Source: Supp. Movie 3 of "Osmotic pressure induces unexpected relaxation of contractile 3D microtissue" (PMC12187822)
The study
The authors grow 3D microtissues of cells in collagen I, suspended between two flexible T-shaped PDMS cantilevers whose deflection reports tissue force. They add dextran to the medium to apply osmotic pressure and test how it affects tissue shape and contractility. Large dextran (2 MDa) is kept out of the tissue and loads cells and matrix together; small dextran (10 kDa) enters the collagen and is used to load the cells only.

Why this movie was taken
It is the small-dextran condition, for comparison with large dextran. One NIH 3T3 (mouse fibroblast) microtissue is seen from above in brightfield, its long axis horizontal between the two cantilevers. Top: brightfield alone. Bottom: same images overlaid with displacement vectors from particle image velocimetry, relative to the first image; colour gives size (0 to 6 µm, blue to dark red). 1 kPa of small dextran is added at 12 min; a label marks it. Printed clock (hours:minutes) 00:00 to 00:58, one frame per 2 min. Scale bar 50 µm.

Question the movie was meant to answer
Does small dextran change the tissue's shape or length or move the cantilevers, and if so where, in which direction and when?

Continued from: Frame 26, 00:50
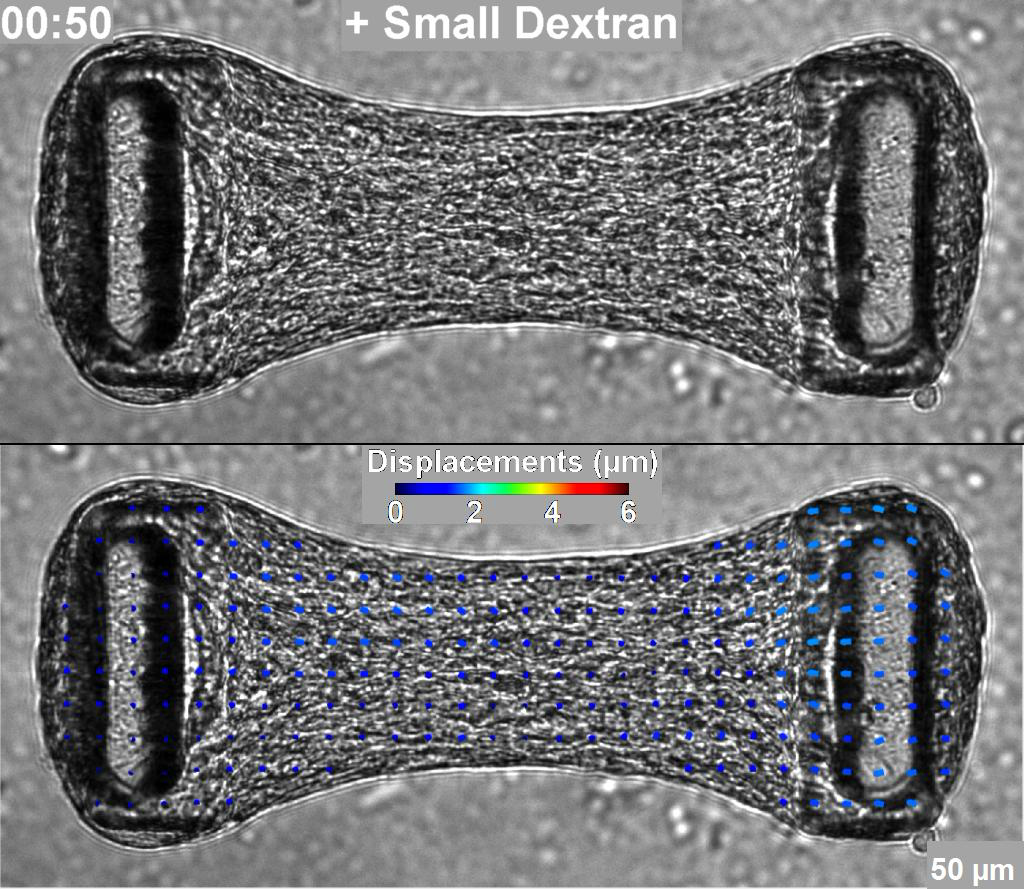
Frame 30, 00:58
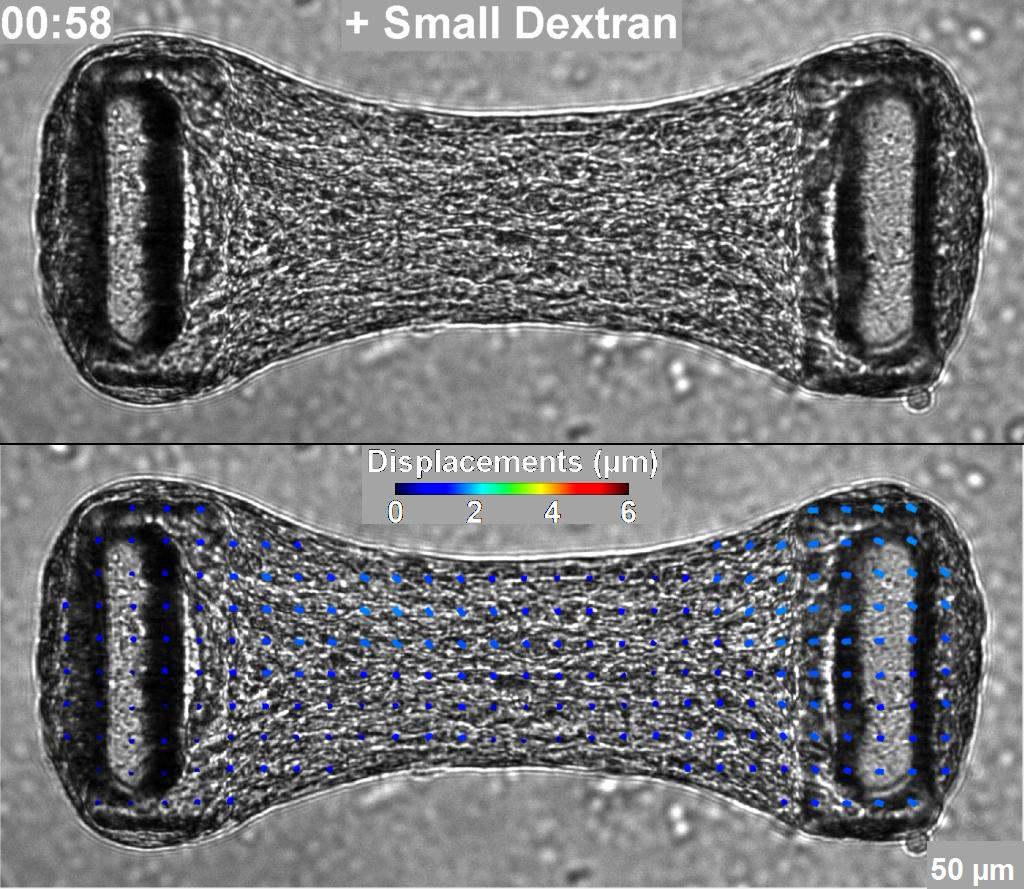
The tissue ends in nearly the same mechanical state it started in, after 46 minutes with small dextran. The waist keeps its width, one cap stays near its origin, and the other remains about 1 µm inward without further gain. The cells therefore mount no sustained contraction that pulls in both cantilevers; the only shortening shared by both ends was the brief one at addition. This fits 10 kDa dextran equilibrating across the collagen and leaving little net load, with 1 kPa too small to shrink cells appreciably. The movie shows neither dextran entry nor a sham addition, so the cause of that first pulse stays open.

The patch near the recovered cap strengthens slightly by 00:54, then levels off at just over 1 µm, still without moving its cap, so slow local cell–matrix rearrangement remains likely. The sphere creeps about 5 µm along the far cap's edge while staying in contact, as a tethered or weakly adherent cell might.

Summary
NIH 3T3 fibroblasts have compacted collagen I into a tissue stretched between two flexible cantilevers. Its inward-curving sides and lengthwise streaks are those expected of a contractile tissue, in which actomyosin pull, passed to collagen through integrins, is balanced by cantilever bending. From 00:00 to 00:10 this balance holds without measurable drift. At 00:12, as dextran is added, the tissue shrinks along both axes: the caps move inward, one by about 2 µm and the other by about 1 µm, and the waist narrows by about 1.5 µm. The width is nearly restored by 00:18, when a little under half of the shortening has reversed. By 00:26 one cap is nearly back and the other stays 1 to 1.5 µm inward, where it remains to 00:58. From about 00:26 a patch of the body creeps by up to roughly 1 µm without moving the nearby cap. Individual cells apparently round and change throughout. The tissue thus keeps nearly its original tension, probably because 10 kDa dextran equilibrates across the collagen and loads cells too weakly to alter their pull.

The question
Small dextran is followed by a brief, small change in shape and no large lasting one. At 00:12 the tissue shortens by 3 to 4 µm, about 0.6% of its length, as both caps move inward along the long axis, and the waist narrows by just over 1%. The waist recovers by about 00:18; the length recovers partly, leaving one cap 1 to 1.5 µm inward from 00:26 to 00:58. In the paper's large-dextran movie the waist narrows more, by roughly 2 to 8 µm depending on position, and both caps then move outward by about 4 to 5 µm, which does not happen here. The movie answers the question partly: the lack of a sustained two-ended response is clear against the baseline, but one tissue without a sham addition cannot show whether dextran caused the brief shrinkage or the one-sided remainder. It also does not show dextran entry, tissue thickness or cell volume.

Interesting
1. The tissue shrinks briefly in both length and width, then re-expands, its width first. Dextran may squeeze the whole tissue until it diffuses in, as a weaker and shorter version of the large-dextran squeeze, though fluid disturbance or a short contraction fits too. My confidence is high in the movement and low in the cause. Sham additions, fluorescent 10 kDa dextran and blebbistatin would separate these.

2. The body patch creeps toward the tissue middle while its neighbouring cap stays still (about 00:26 to 00:54). Cells may be rearranging collagen locally, with the matrix absorbing the strain. My confidence is moderate, because changing texture can bias the displacements. Confocal tracking of labelled nuclei and collagen, with untreated controls, would test this.

3. Several cells round and change shape without disturbing the tissue. One bulges at a cap corner from 00:08, before dextran, and becomes a sphere by 00:24 that stays at the edge; in the body, one oval outline gives way to two round ones at 00:32, and a granular cluster condenses into a bright body that flattens to a thin streak by 00:50. These could be dividing, dying or weakly attached cells; my confidence in any one fate is low. Histone, membrane and caspase reporters would distinguish them.

